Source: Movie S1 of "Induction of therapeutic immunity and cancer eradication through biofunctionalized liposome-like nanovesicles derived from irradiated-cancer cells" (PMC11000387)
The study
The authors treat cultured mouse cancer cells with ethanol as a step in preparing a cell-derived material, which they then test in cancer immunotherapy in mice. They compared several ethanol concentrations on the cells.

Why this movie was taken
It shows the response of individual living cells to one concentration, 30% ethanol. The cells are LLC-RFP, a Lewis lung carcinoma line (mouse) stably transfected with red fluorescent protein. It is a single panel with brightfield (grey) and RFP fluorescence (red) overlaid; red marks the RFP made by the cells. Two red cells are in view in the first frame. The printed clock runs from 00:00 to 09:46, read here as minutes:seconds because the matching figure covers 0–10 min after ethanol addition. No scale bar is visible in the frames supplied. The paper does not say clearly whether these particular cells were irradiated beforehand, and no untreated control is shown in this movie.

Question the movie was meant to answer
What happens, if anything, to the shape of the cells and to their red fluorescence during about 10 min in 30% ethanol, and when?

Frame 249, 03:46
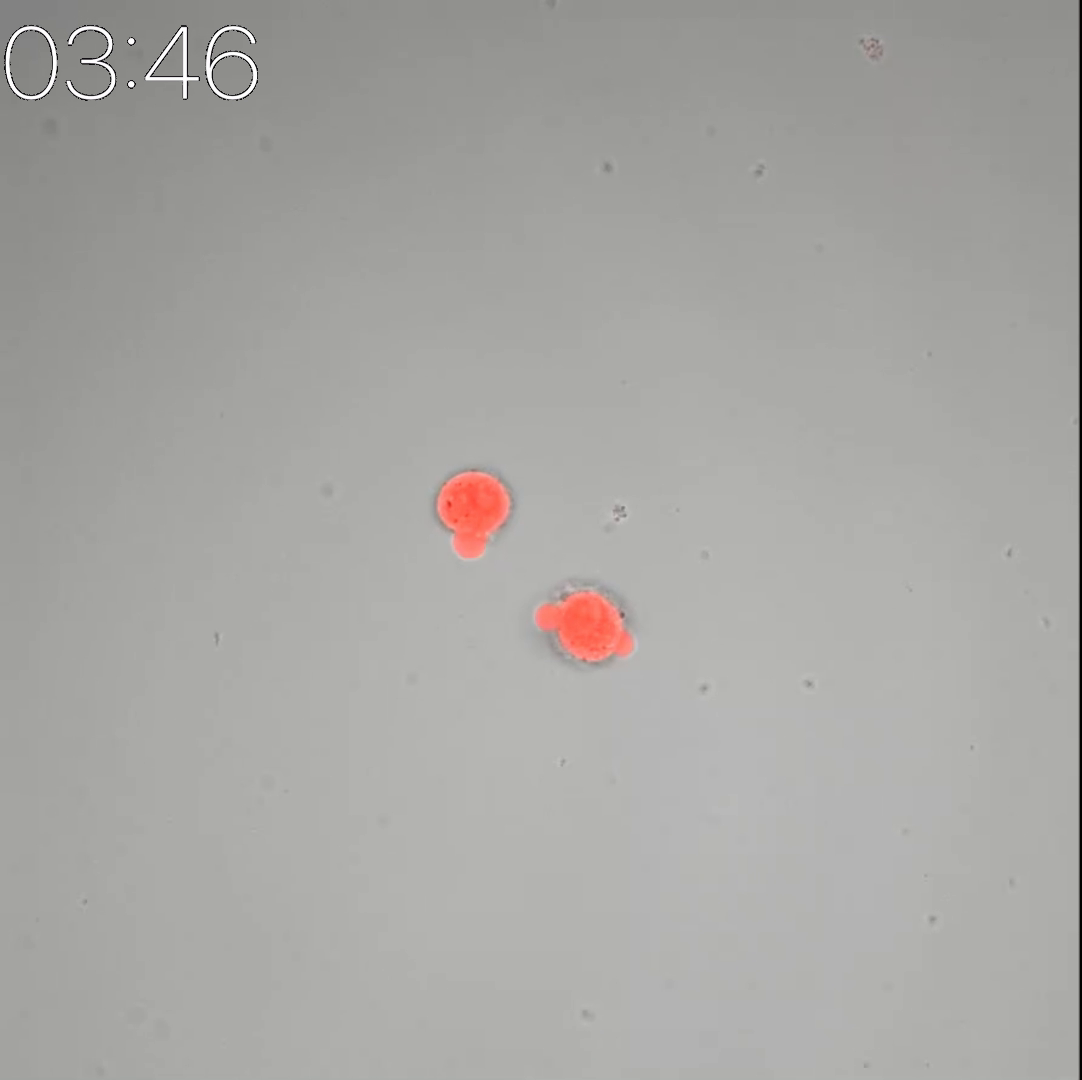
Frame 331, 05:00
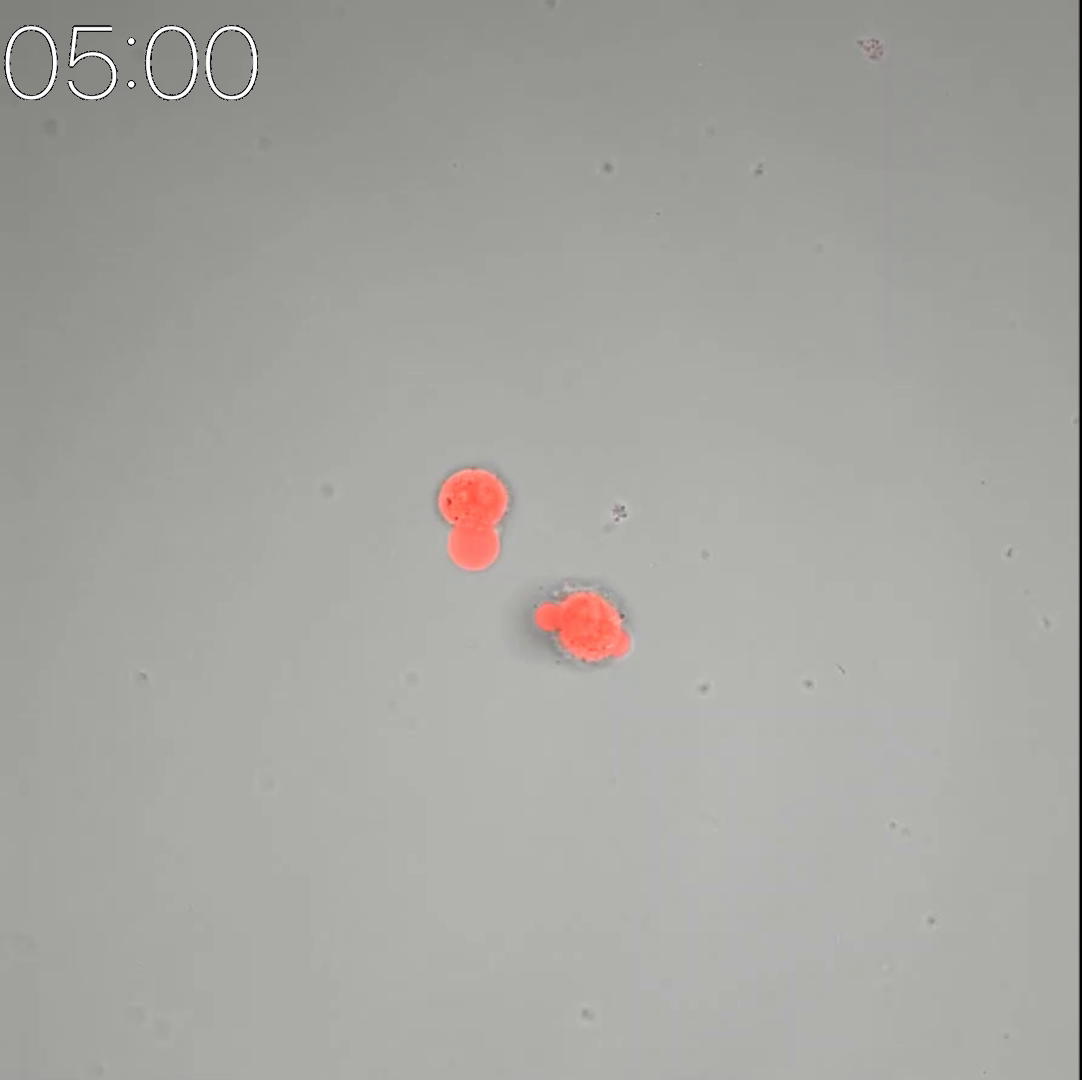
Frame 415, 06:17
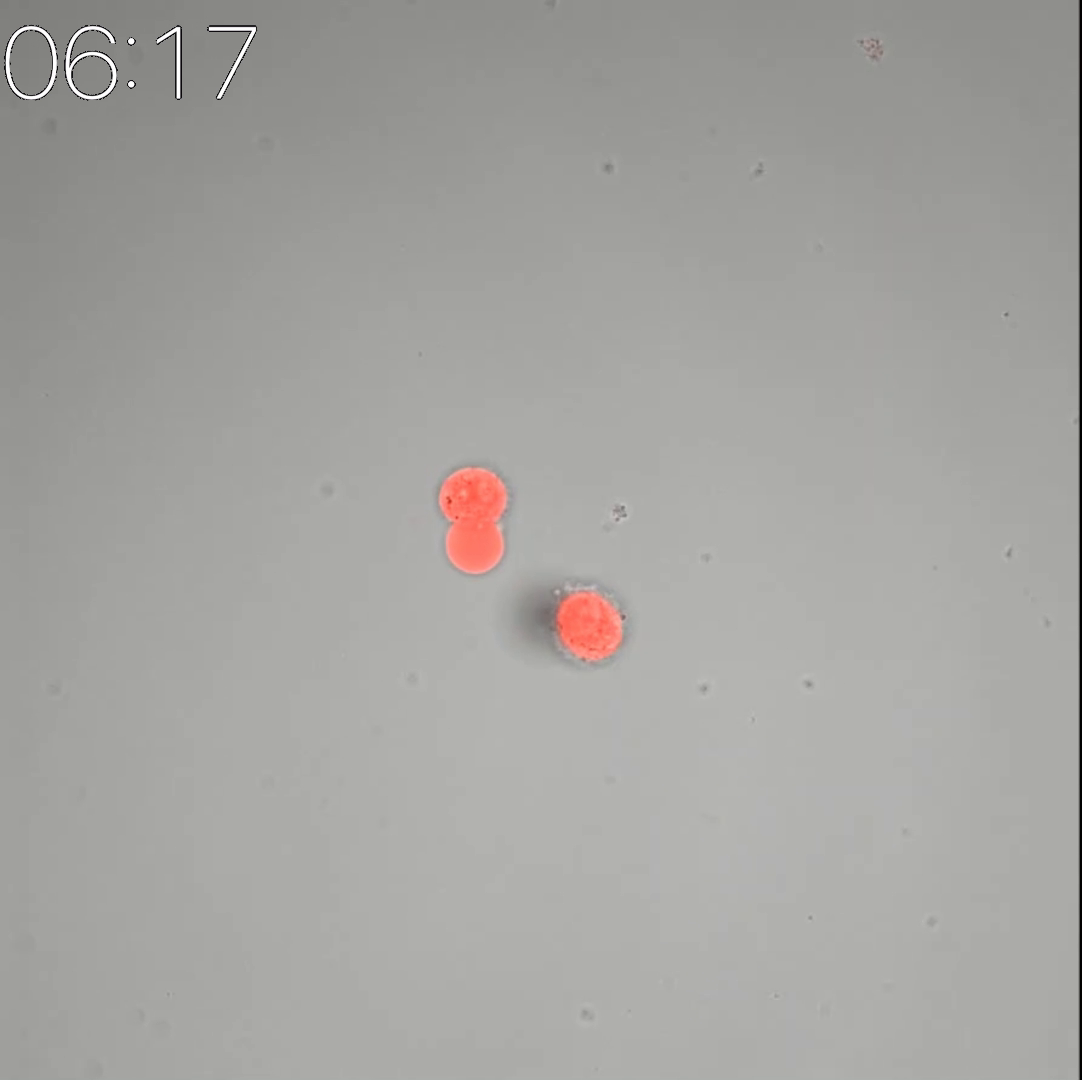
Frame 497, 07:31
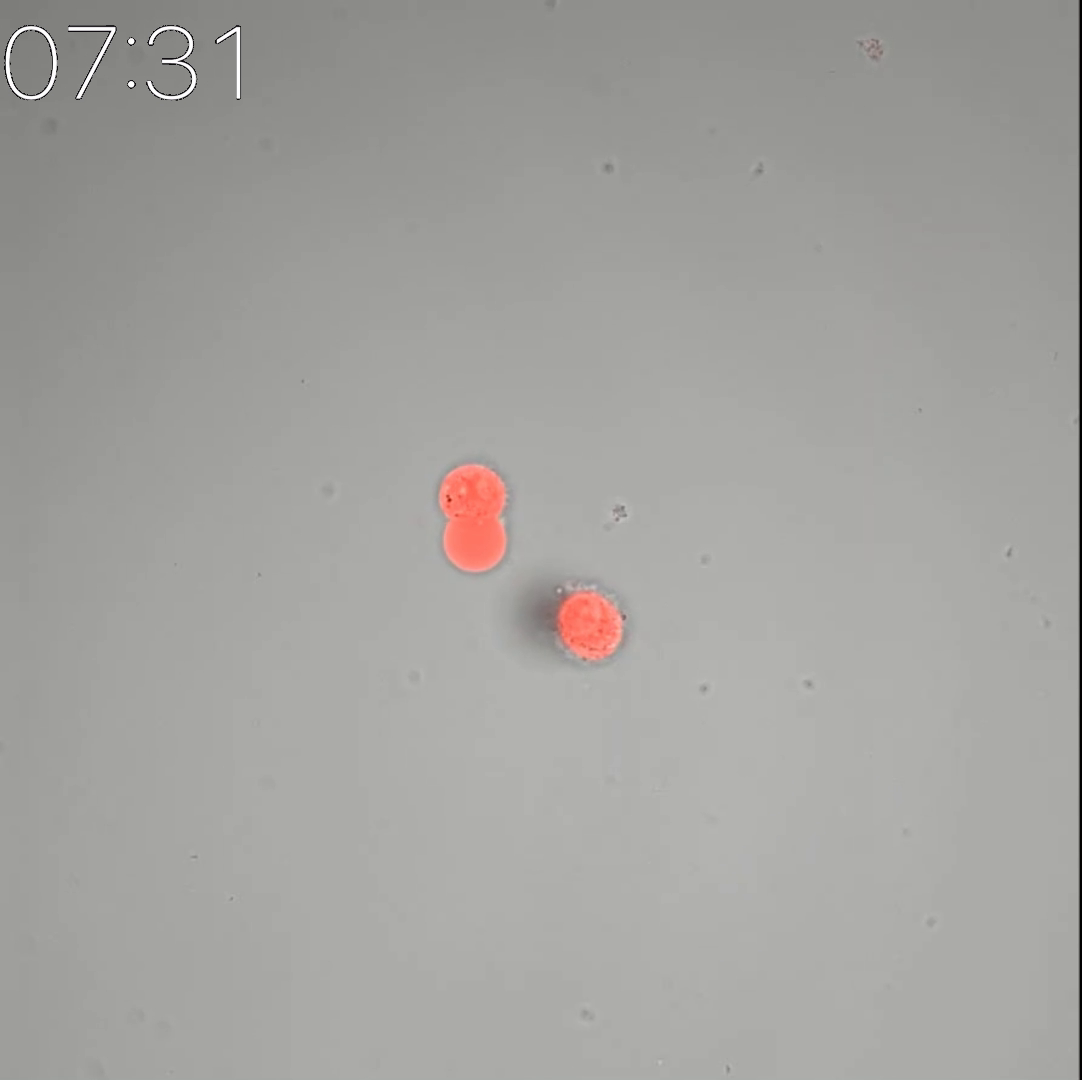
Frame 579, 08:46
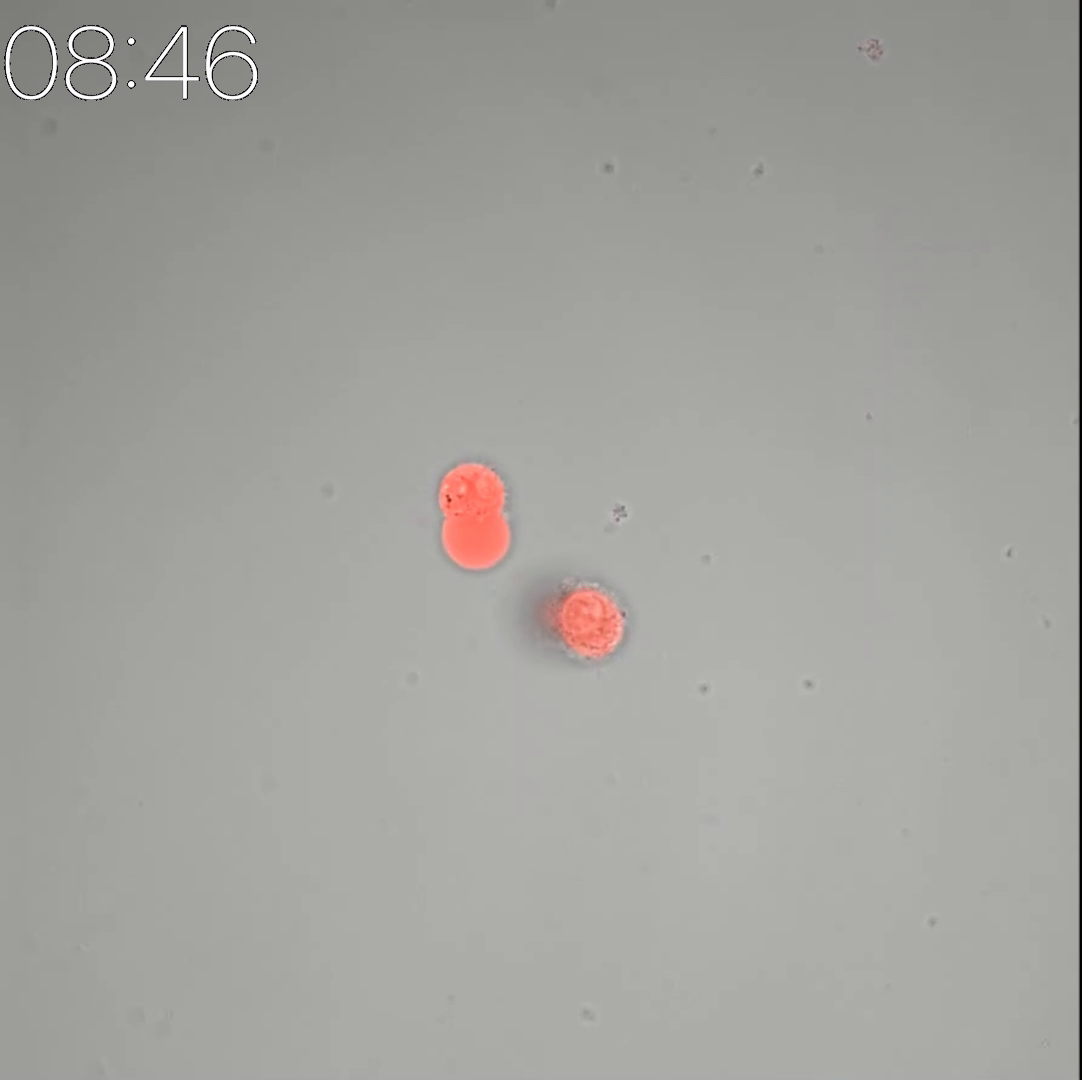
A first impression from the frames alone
Organelles stay behind a sharp boundary although the neck opens to nearly full cell width. Seen: the bleb stays smooth and evenly filled with RFP, while all visible dark inclusions and pale round compartments remain in the body. This holds even after the bleb exceeds the body's width (about 08:16) and the neck broadens so that the lobes begin to merge. Late frames show dark granules along the boundary. Inference: a narrow neck cannot explain the separation, so the body is probably a cohesive gel, either a persisting cytoskeletal mesh or ethanol-coagulated cytoplasm, with fluid cytosol squeezed out of it. One cell would then hold a solid-like and a fluid phase inside one apparently sealed membrane.

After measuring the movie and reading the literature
Ethanol bleb fills with fluid; granules stay put
In 30% ethanol one cancer cell inflates a large smooth bubble of red fluid while its visible granules stay in the cell body, even though the opening between the two is many times wider than a granule.

What holds the granules was not tested: no labels, no FRAP, no actin disruption, no control movie. What follows concerns two cells, and the wide-neck claim only one.

A cell bleb forms when the outer membrane peels off the stiffer interior and fills with fluid. The first reader noticed that the upper cell's bleb stays smooth while its granules remain in the body, even when the lobes nearly merge. That is real in 1 of 1 large bleb. Body texture is four to eight times that of the bleb, and enlarged views show no granule in it, although a spot detector still finds 1-4 weak marks there. The waist widens from about half to 95% of body width and is about 10 um or more once measurable, so a tight neck does not stop granules of about 1 um. The late width is less certain because the lobes may overlap in one focal plane.

During blebbing, 39 features in the upper body and 41 in the lower cell shift relative to their neighbours by only 0.1-0.3 pixel per 15 s. The lower cell is the better case: a bleb disappears amid a spreading haze and the body dims, yet nucleus and granules keep their arrangement. I read this as a cohesive body from which soluble material can leave, about 70% likely. Several results weaken it. Before blebbing the video largely repeats pixels, so early stillness is not evidence. Direct matching of early and late frames separates body from bleb poorly. The upper network deforms by about 2 pixels over the movie.

'Fluid squeezed out' is not supported. From bleb onset the network loses about 3-4% of area once edge tracks are excluded (17% axial shortening with them), while silhouette volume about doubles. Most bleb volume therefore probably came from outside. Cytoskeletal mesh against ethanol-coagulated cytoplasm, and a sealed membrane, remain open.

Fig. 1A shows the same cells and smooth bleb; the text read likens it to pyroptosis without mentioning organelles. Figure S1A was unavailable. The nearest paper opened reports organelles retained in pyroptotic corpses as soluble proteins leave; the cytoplasm is already described as a solid phase soaked in fluid, and 25% DMSO makes cytoplasm-filled blebs. What is left is one clear wide-neck example in ethanol. Video-rate tracking of labelled mitochondria, with and without actin disruption, would settle the cause.

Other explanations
1) Ordinary poroelastic cytoplasm (cytoskeleton plus organelles), no coagulation. For: fits published bleb physics. Against: no label. About 40%. 2) Ethanol-coagulated cytoplasm. For: such a dose can denature protein (established knowledge); body SD rises 6.5 to 11.8. Against: the rise can equally come from loss of fluorescent cytosol. About 30%, alone or with 1. 3) Membrane or septum at the neck. For: fairly sharp front. Against: RFP is in both lobes, front is ragged and off the waist. About 8%. 4) Organelles simply slow or settled, with no gel. For: 15 s sampling, compression, no size-matched tracer. Against: no scatter in 8 min although the opening is wide. About 15%. 5) Bleb partly over or under the body, so the late opening looks too wide. For: total length shrinks 109 to 101 px while lobes stay round. It would weaken the 'full cell width' claim, not the exclusion at frames 331-463. About 35% as a contributor. 6) Focus or compression hides granules in the bleb. Against: rim sharp in both lobes, and Fig. 1A brightfield agrees. About 5%.

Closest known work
Nearest: PMC10611922 (opened at passages): in pyroptosis soluble proteins leave but nucleus, mitochondria and lysosomes are retained. Same: soluble/retained split in a dying cell. Differs: immune cells, gasdermin pores, no ethanol, no wide-neck bleb. PMC4395349 (opened at passages): 25% DMSO blebs contain CFSE-labelled cytoplasm, hypo-osmotic blebs do not. Same: solvent-driven cytoplasm-filled blebs. Differs: no organelle boundary in passages read; blebs retract. PMC13083957 (opened at passages): cytoplasm as a solid phase of cytoskeleton, organelles and ribosomes in fluid; expanding blebs lack actin mesh. This is the general explanation. PMC13008352 (opened at passages): sponge-like cytoplasm; prolonged fluid injection lifts membrane into large blebs. PMC10329692 (opened at passages): about 5% ethanol for hours, reversible blebbing; no exclusion in passages read. PMC3989058, PMC5752838 (opened at passages): reviews, no direct match. PMC10753850, PMC4210606 (opened, no keyword match). Left as new: only that the same split is visible at a wide neck in one cell in 30% ethanol, with little compaction of the body.

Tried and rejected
Stillness before blebbing: claimed in my first draft, withdrawn because 41-59% of body pixels there are exactly repeated. Squeezing by compaction: only 3-4% area loss. A first fit with all 53 tracks gave 17% axial shortening and would favour squeezing; 14 edge, notch and rim tracks were excluded by hand, several of which visibly slid, so the small figure depends on that choice. Direct template matching as an immobility test: weak, controls score almost as high. Red-channel evenness: red is saturated. Free specks in medium: of 3-11 per sampled frame 0-6 are still in place 15 s later, not a size-matched tracer. Drift: most fixed specks move 0-1 px, some up to 2. Literature searches gave no paper on organelle exclusion from ethanol-induced blebs.

